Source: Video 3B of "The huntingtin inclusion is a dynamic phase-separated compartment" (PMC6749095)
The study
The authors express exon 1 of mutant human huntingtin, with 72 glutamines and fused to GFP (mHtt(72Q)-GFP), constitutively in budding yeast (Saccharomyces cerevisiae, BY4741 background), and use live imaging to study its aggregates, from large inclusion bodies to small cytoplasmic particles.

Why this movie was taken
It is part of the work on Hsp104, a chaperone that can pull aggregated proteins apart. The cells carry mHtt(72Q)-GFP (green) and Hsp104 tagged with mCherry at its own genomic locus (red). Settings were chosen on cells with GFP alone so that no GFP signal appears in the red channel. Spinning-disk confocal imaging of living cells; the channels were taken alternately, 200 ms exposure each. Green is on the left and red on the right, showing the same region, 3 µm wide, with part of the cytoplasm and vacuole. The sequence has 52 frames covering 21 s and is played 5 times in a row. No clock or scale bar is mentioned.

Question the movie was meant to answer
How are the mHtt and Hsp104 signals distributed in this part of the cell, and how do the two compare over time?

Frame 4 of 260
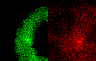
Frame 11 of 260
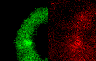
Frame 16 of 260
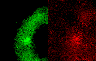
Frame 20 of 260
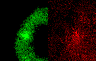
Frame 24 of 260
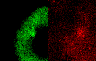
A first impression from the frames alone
Hsp104 travels with one small mobile mHtt particle for most of the record, with no visible mHtt loss. Seen: mHtt forms a compact focus that changes place several times, and Hsp104 enrichment appears at matching places (low in the band in frames 4-16, beside the vacuole in 24-27, farther along the band in 33-36, back toward the vacuole in 42-48). Established: Hsp104 is a disaggregase, and the settings exclude GFP signal in the Hsp104 channel. Inference: the chaperone is associated with a small diffusing assembly, not only with large inclusion bodies. The focus is still bright at the end, so Hsp104 may maintain or remodel the particle without net dissolution in 21 s.

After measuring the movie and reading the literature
Chaperone Hsp104 moves with a drifting huntingtin speck
In one yeast cell, a small drifting speck of mutant huntingtin and the chaperone Hsp104 sit together in 38 of 52 frames over 21 seconds, which is what the source paper made this movie to show; whether Hsp104 maintains or dissolves the speck cannot be read from it.

Mutant huntingtin in yeast forms small particles as well as large inclusions, and both need the disaggregase Hsp104. The first reader saw one mobile particle carrying Hsp104 for most of this record, and inferred that Hsp104 may maintain or remodel it without dissolving it.

What cannot be tested comes first. No movie has an inert red protein, an Hsp104 mutant or a volumetric huntingtin measurement, so no claim about Hsp104 activity can be checked. The record is one particle, 52 frames, looped five times.

The co-movement is real but incomplete. Spots found separately in each channel lie within 312 nm in 38 of 52 frames; the best of 41 time-shifted pairings gives 20. Agreement is nearly unbroken in frames 4-29 (25 of 26), lost in 30-31, and back in 32-42 (9 of 11). Against the reader, frames 43-48 fail: 1 of 6 match, and red is not raised at the green position. Green is then diffuse, so this may be defocus, two particles or separation; the movie does not say. Frames 49-52 match in 3 of 4. Smaller movements also agree, only modestly (r about 0.4; none of 41 time-shifts does as well). Channel registration was fitted from the same data, and static images suggest a somewhat different offset.

The controls support association. In the GFP-only movie, an inclusion gives no red spot (0.990 ± 0.010 over 28 frames) and no dynamic correlation (at most 0.03). In the other two-colour movie red is raised at the green spot in 12 of 12 frames. So bleed-through and chance are poor explanations; accumulation of any red protein in thicker cytoplasm is unlikely but not excluded.

Seen, then, is that the two signals travel together in most frames, for two particles in two movies. Physical binding and single identity through the gaps are inferred. 'No mHtt loss' is not shown: brightness falls slightly and non-significantly (p = 0.21), with bleaching, one focal plane and display scaling as confounders. An idle, a slow and a balanced chaperone would look alike in 21 s.

The source paper states the seen part outright, with this video as evidence: both proteins are together in small particles. It also shows random motion of huntingtin particles (Fig 2) and the need for Hsp104 (Fig 5), and says Hsp104's role in release is undetermined. Outside it, small Htt103Q foci with Hsp104 were seen after heat stress. What remains new is a co-movement number for one particle. The finding is ordinary: it is the published point of the movie.

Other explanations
1. GFP bleed-through: about 2%. Against: V3A red ratio 0.990 ± 0.010 where green is 1.79, correlation at most 0.03. Caveat: V3A red is displayed with different contrast, and shows IBs, not small particles.
2. Both signals follow cytoplasm thickness or vacuole movement (any red protein would do): about 5%. Against: static pattern subtracted; enrichment is local and small steps agree. For: the step and high-pass correlations are modest (0.38-0.40), and no inert mCherry control exists, so it is not excluded.
3. More than one particle passing in turn, or a swap at 30-31 or 43-48: about 30%. It would break 'one particle throughout' but not co-occurrence.
4. Noise or chance: under 1% (time-shift nulls).
5. Hsp104 maintaining, slowly dissolving, or idle on the particle: undetermined; all fit a noisy, non-significant brightness trend.

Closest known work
Nearest: PMC6749095 (opened), the source: same movie, same conclusion; left as new is only a number for co-movement of one particle.
PMC4117435 (opened at passages): Htt103Q-mRFP small foci co-localise with Hsp104-GFP in about 97% of cells having both, after heat shock and recovery. Same pairing on small foci; differs in construct, heat stress and in being a cell-level snapshot count.
PMC10169802 (opened at passages): engineered Hsp104 fusion relocates mHtt aggregates; artificial system.
PMC10462735 (not opened; abstract opening): Sec7, Hsp104 diffusion and IPOD formation.

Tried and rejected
Loops as extra evidence (identical). Bleed-through (V3A). Slow common drift or chance (41 time-shifts). Brightness as a sign of loss or maintenance (not significant, confounded). My earlier statement that all four of the reader's windows match used window medians; per frame, 43-48 does not match. Upper Hsp104-rich patch in frames 8-12 (red 1.87 versus 1.35 before, green 2.89 versus 2.53): weak, and Hsp104-only particles are already in the paper. MSD rises roughly linearly, but from one particle and preselected frames, so no diffusion claim is made.

